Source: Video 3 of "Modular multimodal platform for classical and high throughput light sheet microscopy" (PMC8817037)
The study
The authors build a modular light-sheet fluorescence microscope with interchangeable illumination, detection and sample-mounting parts, and try it on zebrafish embryos and larvae, mouse embryos and 3D cell cultures.

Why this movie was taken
It is a two-colour, live time-lapse test of the "Classic" mode, in which the sample is moved mechanically through a vertical light sheet. A living zebrafish embryo expresses GFP:Myosin (gray) and carries injected cells that the authors call bleb cells, labelled with mCherry:Myosin (orange). The embryo is lit from both sides at once and detected from two opposite sides: left panel, front-side detection; right panel, back-side detection. Each frame is a maximum intensity projection of a stack, so depth is flattened. There are 150 time points, one every 2 min; the printed clock (hours:minutes) runs from 00:00 to 04:58. Scale bar 100 µm. The embryo's stage and the number of cells injected are not stated.

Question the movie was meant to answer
Can the embryo and the injected cells be followed together over time from both sides, and what do their positions, shapes and movements look like?

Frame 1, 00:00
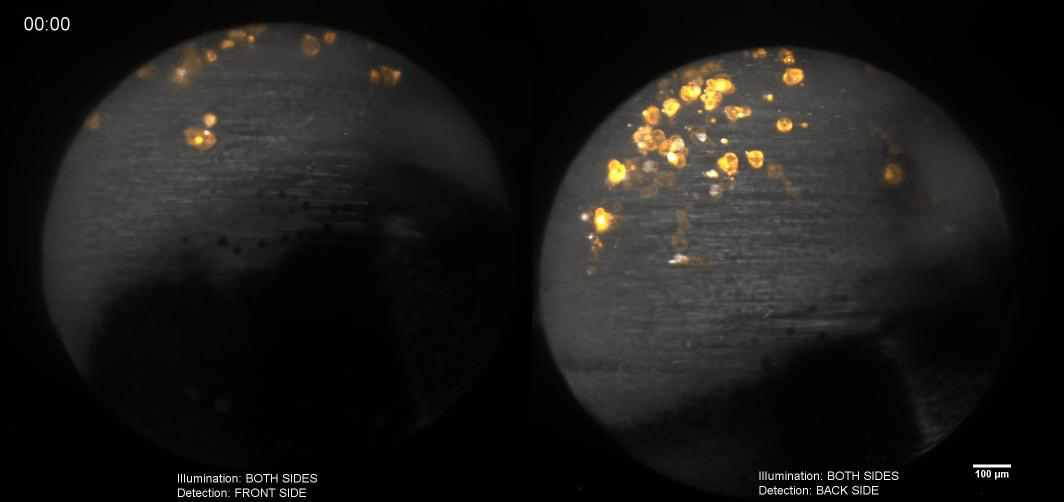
The system pairs two cell populations: a living zebrafish embryo expressing GFP:Myosin, and mCherry:Myosin "bleb cells" injected into it. Non-muscle myosin II pulls on actin in the cortex beneath the membrane. Where cortical tension drives the membrane off its cortex, pressure inflates a bleb, and myosin normally returns to retract it. In other zebrafish work, highly contractile progenitor cells can instead keep a stable bleb, with a myosin-poor front and myosin-rich rear, and migrate rapidly using rearward cortical flow (PMC4328143). Whether these cells do so is what the time-lapse can test, while showing how the host tissue moves around them.

At the start, the injected cells lie scattered over one region of the embryo, probably the blastoderm, and most clearly face the back-side camera; the front view catches only a few. Many are rounded with mCherry:Myosin brightest at the rim, as expected for a contractile cortex, and several carry rounded lobes. These could be blebs or neighbouring cells overlapping in projection, and the small bright bodies may be fragments of damaged cells. The host's GFP:Myosin is diffuse; the fine parallel streaks are probably light-sheet shadows, not myosin cables. The dark area opposite is probably light-scattering yolk, so its edge may not mark the true tissue margin. By the printed bar the embryo would be about 1.2 mm across, against about 0.7 mm for a typical zebrafish embryo (PMC13139408), so distances read from that bar are probably nearly twofold too large. One frame cannot reveal migration.

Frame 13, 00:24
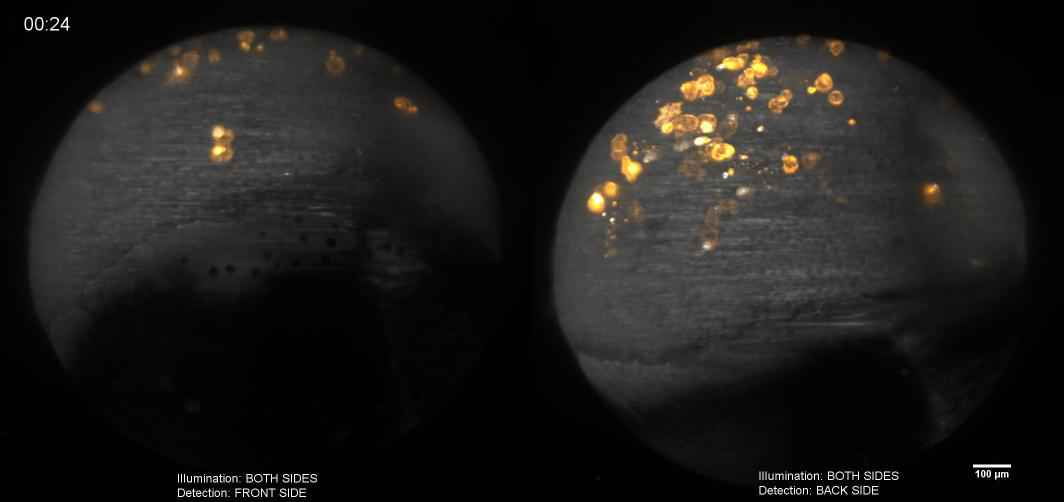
The injected cells are changing shape and rearranging, but much of their apparent travel is probably the embryo turning. Cells on one flank rise, those near the top sweep across and those on the opposite flank descend, and the front view shows a similar arc. The body also tilts: until about 00:16 the front-view pair and the dark discs near the yolk slide roughly 45–60 µm yolkward while central back-view cells shift about 35 µm away from the yolk; by 00:24 that tilt has stopped. A whole-body turn explains these shared motions more simply than migration of every cell.

Some movement is local. In the back view, two bright cells come into contact by about 00:08 and then separate widely, mostly in the last minutes. Changing lobes and rims of mCherry:Myosin fit an active contractile cortex pushing out and retracting protrusions, though overlapping cells in projection could look similar. One bright body near the flank resolves into two, probably neighbours uncovering each other; division is possible but not shown.

Small puncta become more numerous between cells late in the interval, perhaps shed membrane or dying-cell fragments. In the host, a jagged seam becomes clearer near the yolk; it may be a tissue margin, but its advance cannot be separated from the turning.

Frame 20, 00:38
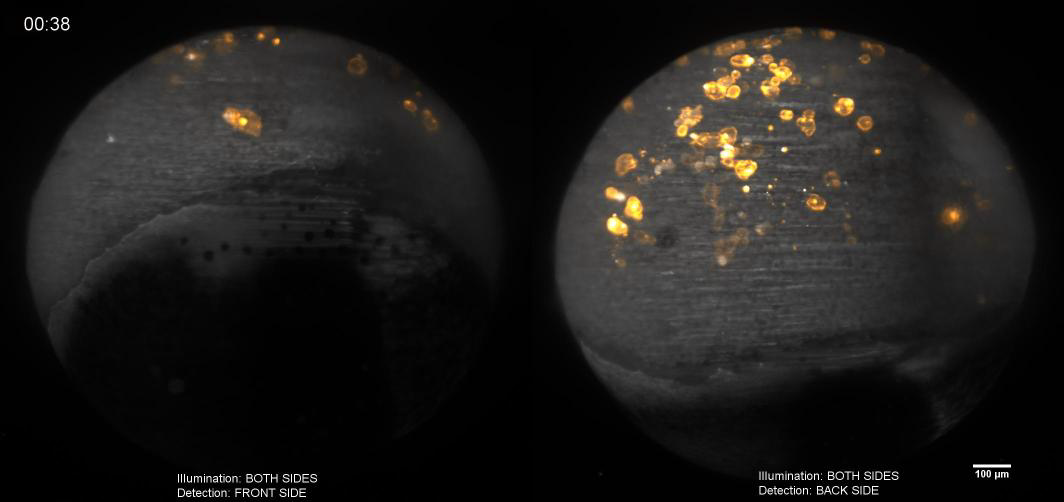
The embryo is still turning, and its tilt has now reversed. In the back view most injected cells and the host's seam shift toward the yolk, while in the front view the central pair and the dark discs drift the opposite way. A rolling body explains those opposed motions more simply than epiboly, which should carry the margin yolkward on both faces.

On top of this, individual cells deform within minutes. One cell of the front-view pair puts out a broad, dim lobe by 00:26–00:28, and the pair then draws into one elongated mass. In the back view, two rounded cells lengthen at about the same time, then become compact again by 00:32–00:38. That fits bleb-like expansion followed by myosin-driven retraction, though neighbours sliding over each other could mimic it. The bright flank cells also bunch together and partly separate, without clear directed migration.

In the front view the host seam sharpens into a continuous arc, probably the blastoderm margin. The discs beyond it may be yolk syncytial nuclei excluding GFP:Myosin. A single larger dark patch appears in the back-view tissue beside the flank cells from about 00:26, perhaps a thin spot or gap in the host layer.

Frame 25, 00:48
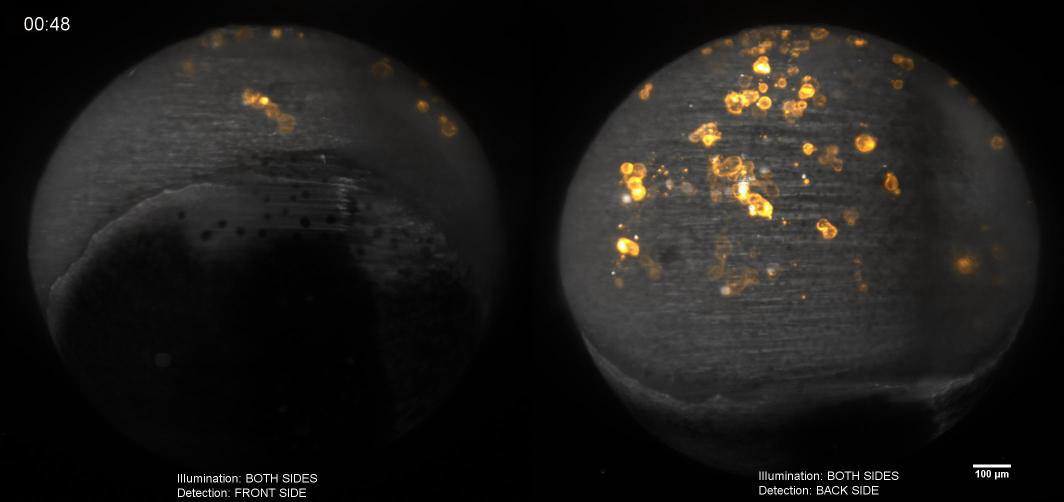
Some injected cells now seem to move on their own, on top of the embryo's continuing roll. The roll still carries the seam and most cells yolkward in the back view, while in the front view the seam and dark discs shift away from the yolk.

Two neighbouring bright flank cells in the back view go opposite ways. One moves yolkward with the host, while the other moves against it until about 00:42, then joins the small group above. The gap between them grows from roughly 60 to 150 µm in ten minutes, hard to explain by rigid rotation. Bleb-driven crawling is a candidate, but local tissue flow or differences in depth remain possible.

Another cell changes from round to elongated by 00:42–00:44, then narrows into two lobes. A contractile neck beneath a large bleb would give this shape; late division or an overlapping neighbour could too. In the front view, the elongated mass stretches into a bright body trailed by a dimmer rounded one, supporting the earlier reading of two cells.

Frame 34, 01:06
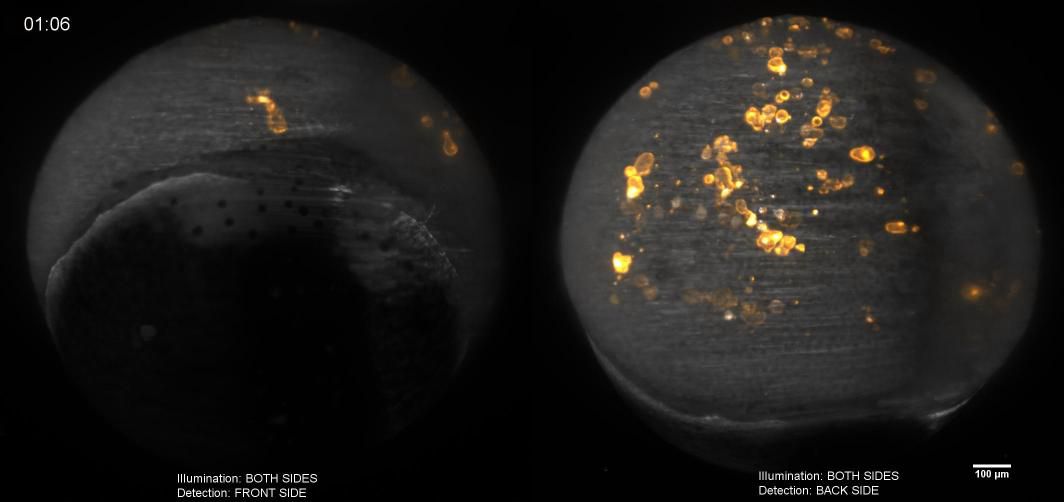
Individual injected cells are now moving apart from their neighbours and regrouping faster than the roll can explain. The roll continues more slowly: the host seam still shifts yolkward in the back view and slightly the other way in the front view.

In the back view, the two-lobed cell described earlier closes a gap of nearly 200 µm to a bright central cell, mostly after 00:56, and lies in a short chain with it by 01:06. Its changing lobes and narrow neck fit myosin-driven constriction behind a bleb, so active crawling is plausible. Its path is indirect, however, and shows no steady direction. Another cell near the far flank travels about 110 µm yolkward while its neighbour moves only about 30 µm. Flow at different depths could contribute.

The central cell elongates by 00:54 and compacts by 01:04. In the front view, the supposed pair stays joined by a thin stalk without travelling, so a single cell with a long-lived bleb becomes possible again. Stable shape alone therefore need not mean migration.

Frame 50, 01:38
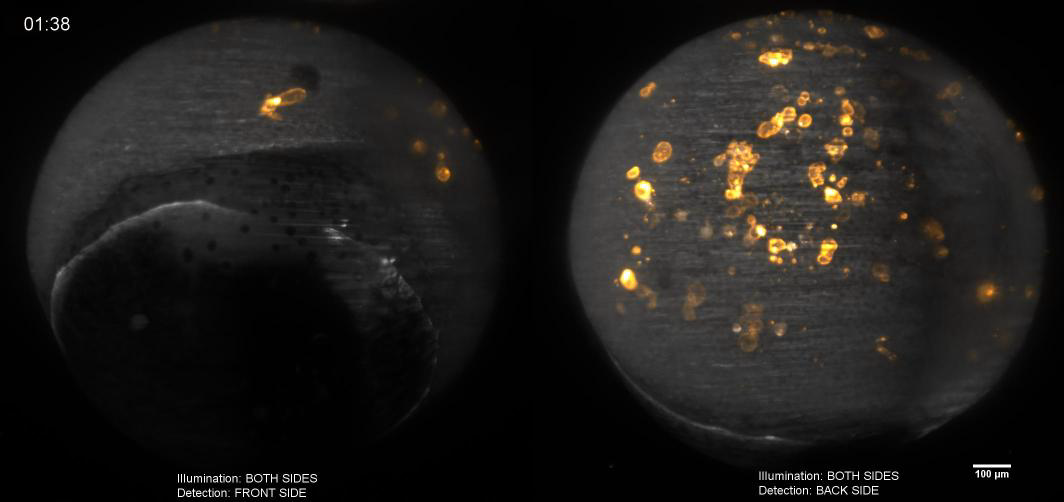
The host is now probably undergoing epiboly, on top of any residual roll. The GFP:Myosin-marked margin moves yolkward in both views. In the front view it advances about 75 µm, mostly after 01:22, while a faint body in the yolk drifts slightly the other way. The dark discs travel with the margin, but the tissue edge behind it barely moves, so the gap widens. This suggests a leading surface layer and yolk syncytium outrunning deeper cells. In zebrafish, myosin in the yolk syncytial layer helps pull this margin. The earlier roll-only explanation is no longer sufficient. Nearer the front-view injected pair, a single larger dark disc becomes distinct in the host tissue from about 01:20; it could be a gap, a thin region or a shadow.

In the back view, the central chain compacts by 01:12, then splits; one cell moves about 110 µm away by 01:38. Another bright cell turns inward after 01:16, travelling roughly 130 µm while changing shape, consistent with bleb-assisted crawling. A many-lobed cluster nearby merely drifts.

The front-view pair rounds up, then extends a dim lobe in a new direction without travelling. This fits repeated blebbing, though two cells rolling past each other could mimic it.

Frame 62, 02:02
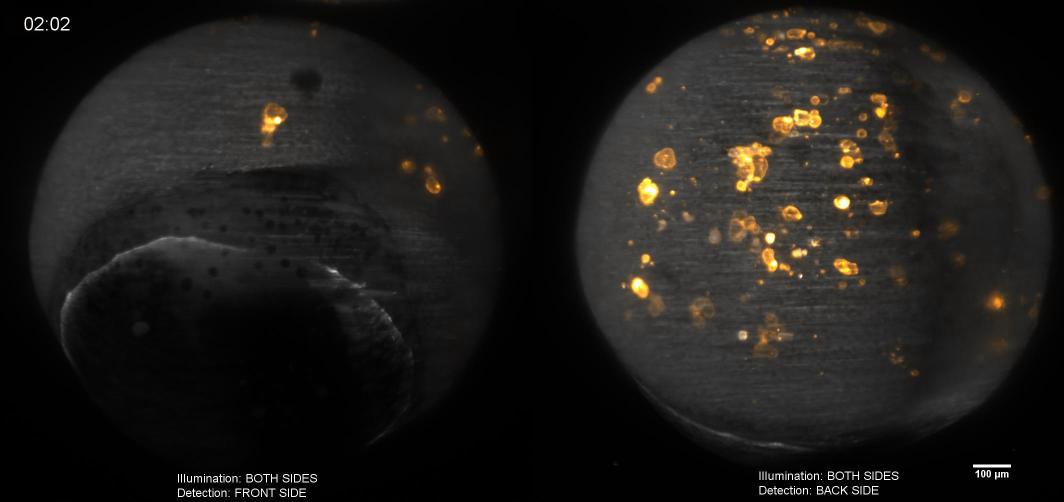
Epiboly is continuing, and the host's leading edge is now closing in around the yolk as well as sliding over it. In the front view, the GFP:Myosin-rich margin advances about 100 µm fairly steadily, and the opening it encircles narrows. That narrowing fits the actomyosin ring that, in other zebrafish work, helps pull the margin past the equator, though residual turning could add to it. The tissue edge behind also moves now, but only about half as far, so the deeper cells probably still lag.

In the back view, one injected cell travels about 120 µm yolkward and inward, mostly by 01:54, while its bright neighbour shifts only about 30 µm. It elongates, becomes two-lobed around 01:50, then compacts and nearly stops, tying shape change to movement as bleb-assisted crawling would. The many-lobed cluster instead draws in its trailing end without migrating.

In the front view, the dim lobe persists until about 01:54, then is drawn in by 02:02. That is long for an ordinary bleb, so a stable bleb or a second cell remains possible.

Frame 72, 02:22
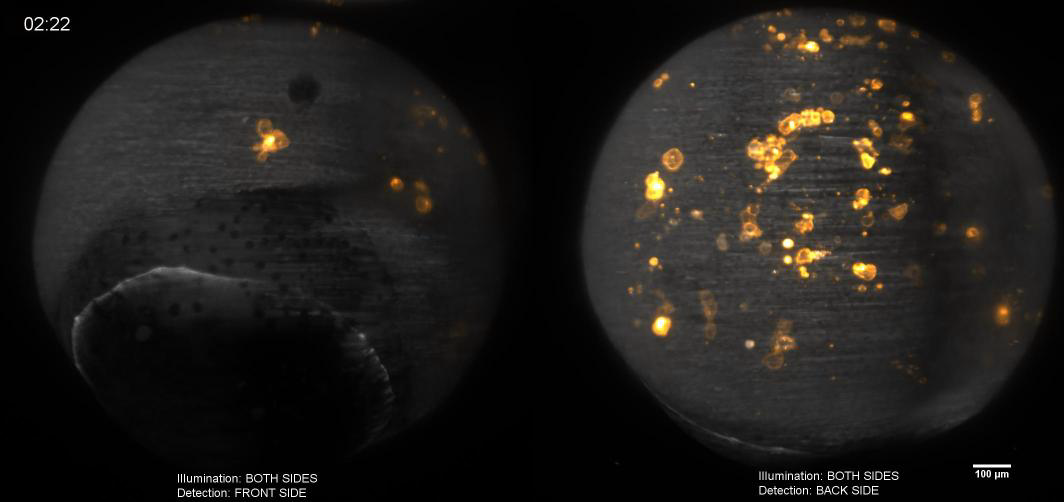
Epiboly continues. In the front view the GFP:Myosin-rich margin advances about 80 µm and the opening narrows by roughly 90 µm. The tissue edge behind it now moves about 55 µm, so the deeper cells lag less than before. The front-view injected cells also shift about 50 µm yolkward, which tissue drag explains without crawling.

Against that drift, one bright cell in the back view makes a rapid burst. It stays put until about 02:08, moves nearly 100 µm yolkward by 02:16, with the longest step at 02:12–02:14, then almost stops. It is elongated as it sets off, its dimmer end leading and its mCherry:Myosin-brighter end trailing, and is rounder on stopping, while its upper flank neighbour barely moves. That polarity is the one described for migrating stable-bleb cells in zebrafish (PMC4328143), so bleb-driven crawling is a good candidate; local flow at another depth could contribute.

Other cells deform without migrating. A dim cell extends a long lobe toward the many-lobed cluster by 02:06 and has lost most of it by 02:22, while the cluster draws out a thin, beaded tail. The front-view pair stretches, then becomes a several-lobed rosette, fitting repeated blebbing in changing directions or cells sliding over one another.

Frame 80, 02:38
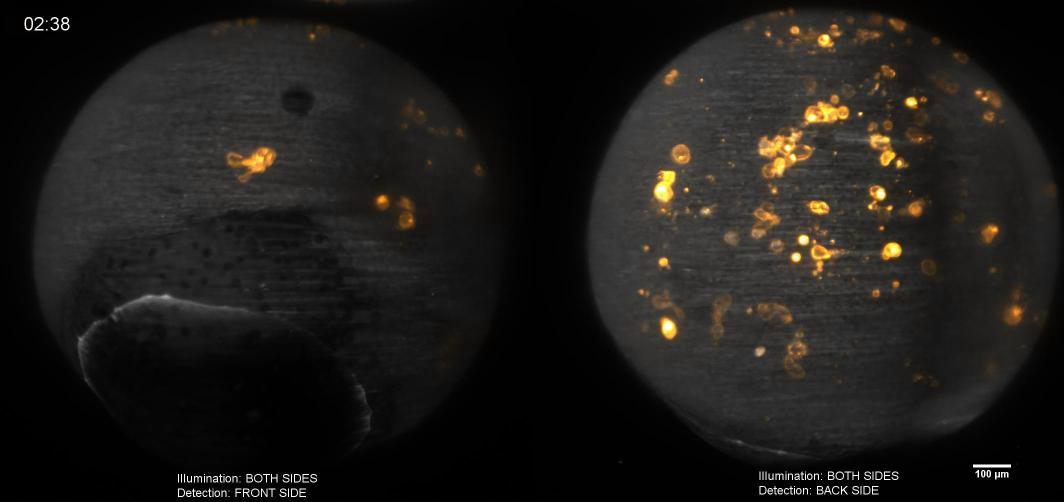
Epiboly continues at a similar pace. In the front view the GFP:Myosin-rich margin advances nearly 80 µm and the opening narrows by about 65 µm. The tissue edge and the nearby injected cells move yolkward roughly 55–60 µm, so host tissue is probably carrying those cells. Upper back-view cells instead drift slightly away from the yolk, so a small roll opposite to the early one may exaggerate the front-view advance.

One bright back-view cell travels about 90 µm sideways and away from the yolk, fastest at 02:24–02:30. Its neighbours share roughly 35 µm of sideways drift, leaving about 55 µm of its own movement. It changes from lobed to angular to compact, and as it sets off a dimmer lobe leads while the mCherry:Myosin-bright part trails. This resembles earlier shape-linked bursts, but in another direction, arguing against a shared guidance cue. The flank cell that burst yolkward before now only drifts, so movement looks intermittent.

The many-lobed cluster draws in its beaded tail by 02:30 but keeps a broad, smooth lobe throughout, too long for an ordinary bleb; it may be a stable bleb or a second cell. The front-view rosette stretches into an elongated, lobed body while riding with the tissue.

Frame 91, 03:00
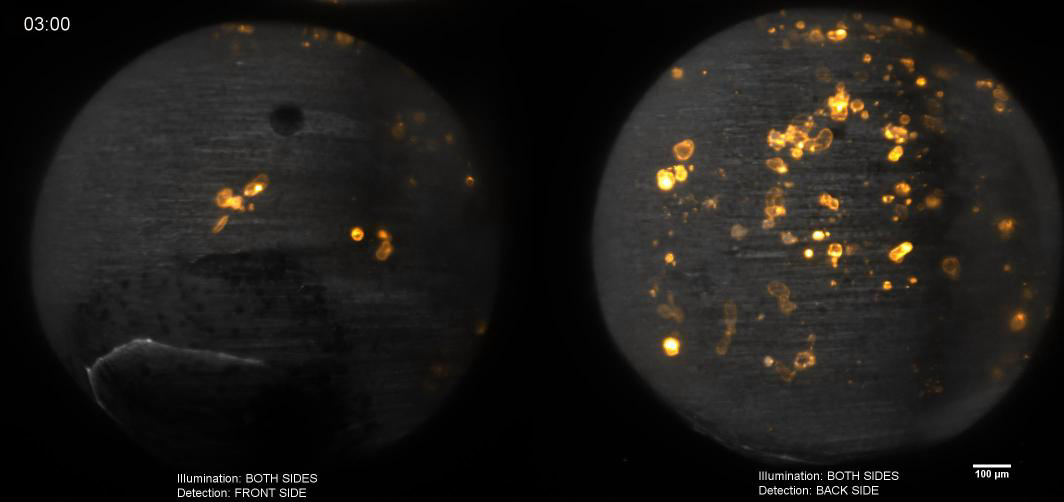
Epiboly continues, and the deeper cells are now nearly keeping pace with the leading edge. In the front view the GFP:Myosin-rich margin advances about 115 µm, while the tissue edge behind it and the injected cells move roughly 90–100 µm, so tissue drag probably carries those cells. A dark disc in the upper tissue moves only about 50 µm the same way. Far-side upper cells drift slightly away from the yolk, so some roll may still inflate the advance. The ring's far limb fades from about 02:46, leaving its closure unmeasured.

Injected cells deform more than they travel. In the back view, a central cell crumples, swells into a smooth triangle by 02:52 and compacts by 03:00, fitting bleb expansion and myosin-driven retraction. Its bright neighbour elongates but barely travels, so elongation alone does not produce crawling.

The front-view lobed body separates into at least three pieces, making several cells or fragments likelier than one cell with a stable bleb.

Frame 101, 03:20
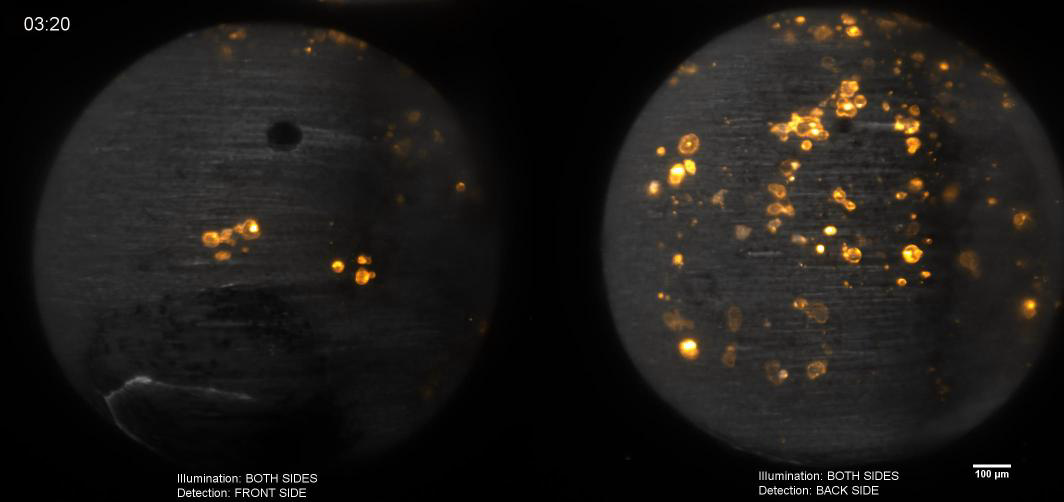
Epiboly continues without slowing. In the front view the GFP:Myosin-rich margin advances about 100 µm and its visible side moves inward by roughly 45 µm, while the tissue edge and front-view injected cells follow by 80–90 µm, so the deeper cells still nearly keep pace. An upper dark disc moves only about 40 µm. Tissue nearer the animal pole would lag in this way if the sheet stretches as the margin is pulled, though some residual roll cannot be excluded.

The back-view cells share a sideways drift of about 25–30 µm, matching the body outline, and show little travel beyond it. They mostly reshape: the bright elongated cell rounds within about eight minutes and stays round, while a dim cell near the yolk lengthens in changing directions without getting anywhere. Cortical contraction without traction could explain this; mitotic rounding is possible for the bright cell, but no division follows.

The many-lobed cluster's long-lived lobe becomes angular by 03:14 and merges into the cluster by 03:20, through retraction or overlap. A long dim body separates into two, probably neighbouring cells.

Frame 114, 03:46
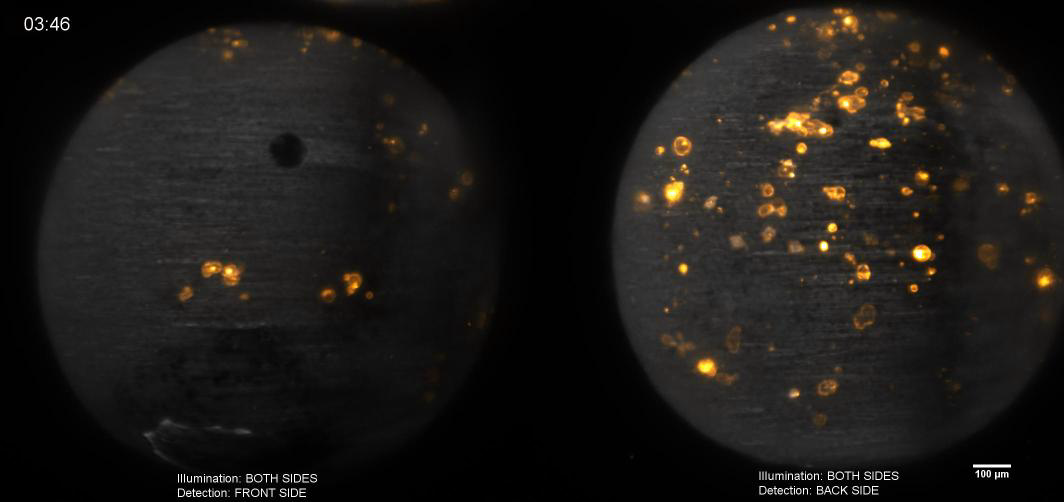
Injected cells are moving independently again while the host continues epiboly. In the back view, two cells set off sideways in opposite directions, mostly after 03:32 for the upper one, which a roll alone cannot produce. A dim cell near the yolk travels about 125 µm with the body's drift. A broad, dim lobe leads and small mCherry:Myosin-bright bodies stay at its narrower rear, most clearly at 03:42, before it turns and shortens. That front-rear polarity matches migrating stable-bleb cells in other zebrafish work (PMC4328143), and makes one polarised cell likely. An upper bright cell moves about 85 µm against the drift, lengthening along its path by 03:38. Both fit bleb-driven crawling, though local flow at different depths remains possible. A dumbbell-shaped cell between them keeps its neck but barely travels, so a lasting constriction alone is not enough; the cell probably also needs traction or cortical flow.

In the front view, the GFP:Myosin-rich margin advances about 100 µm steadily and its visible opening narrows by roughly 110 µm, faster than before. Tissue edge and injected cells follow by 75–110 µm, while the upper dark disc moves only about 40 µm. The injected string breaks into separate bodies by 03:38, then two regroup, favouring several cells.

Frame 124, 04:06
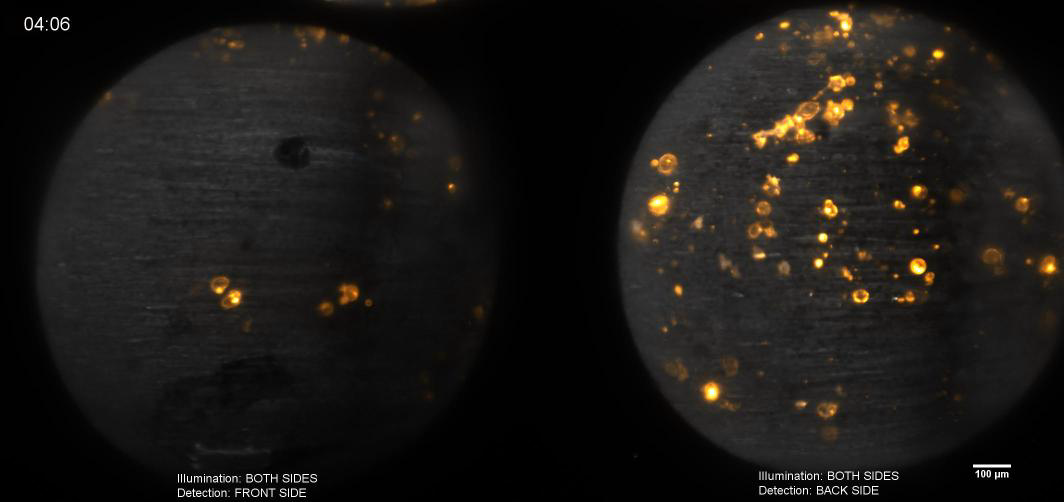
Epiboly is now closing the yolk opening more than advancing down the visible face. In the front view the visible part of the GFP:Myosin-rich margin moves inward by about 120 µm but yolkward only about 55 µm. Its curve toward the vegetal pole foreshortens that advance. The tissue edge behind moves roughly 90 µm. Lower back-view cells now also travel 35–65 µm yolkward, which epiboly on both faces explains better than roll.

Against that flow, the dim back-view cell that had been moving sideways turns away from the yolk. It becomes two-lobed by 03:56, its dim, round lobe leading and the brighter one trailing, then by 04:02 it stretches into a thin strand that reaches a small bright cell already lying nearby. By 04:06 only small bright bodies, including that neighbour, stand out at its site. Repolarised bleb-driven crawling could explain the turn; rupture, or retraction with a change in depth, could explain the fading.

The many-lobed cluster opens into a slanted chain. A broad lobe emerging around 03:56–04:00 becomes a distinct oval with its own mCherry:Myosin rim, favouring a second cell over a stable bleb.

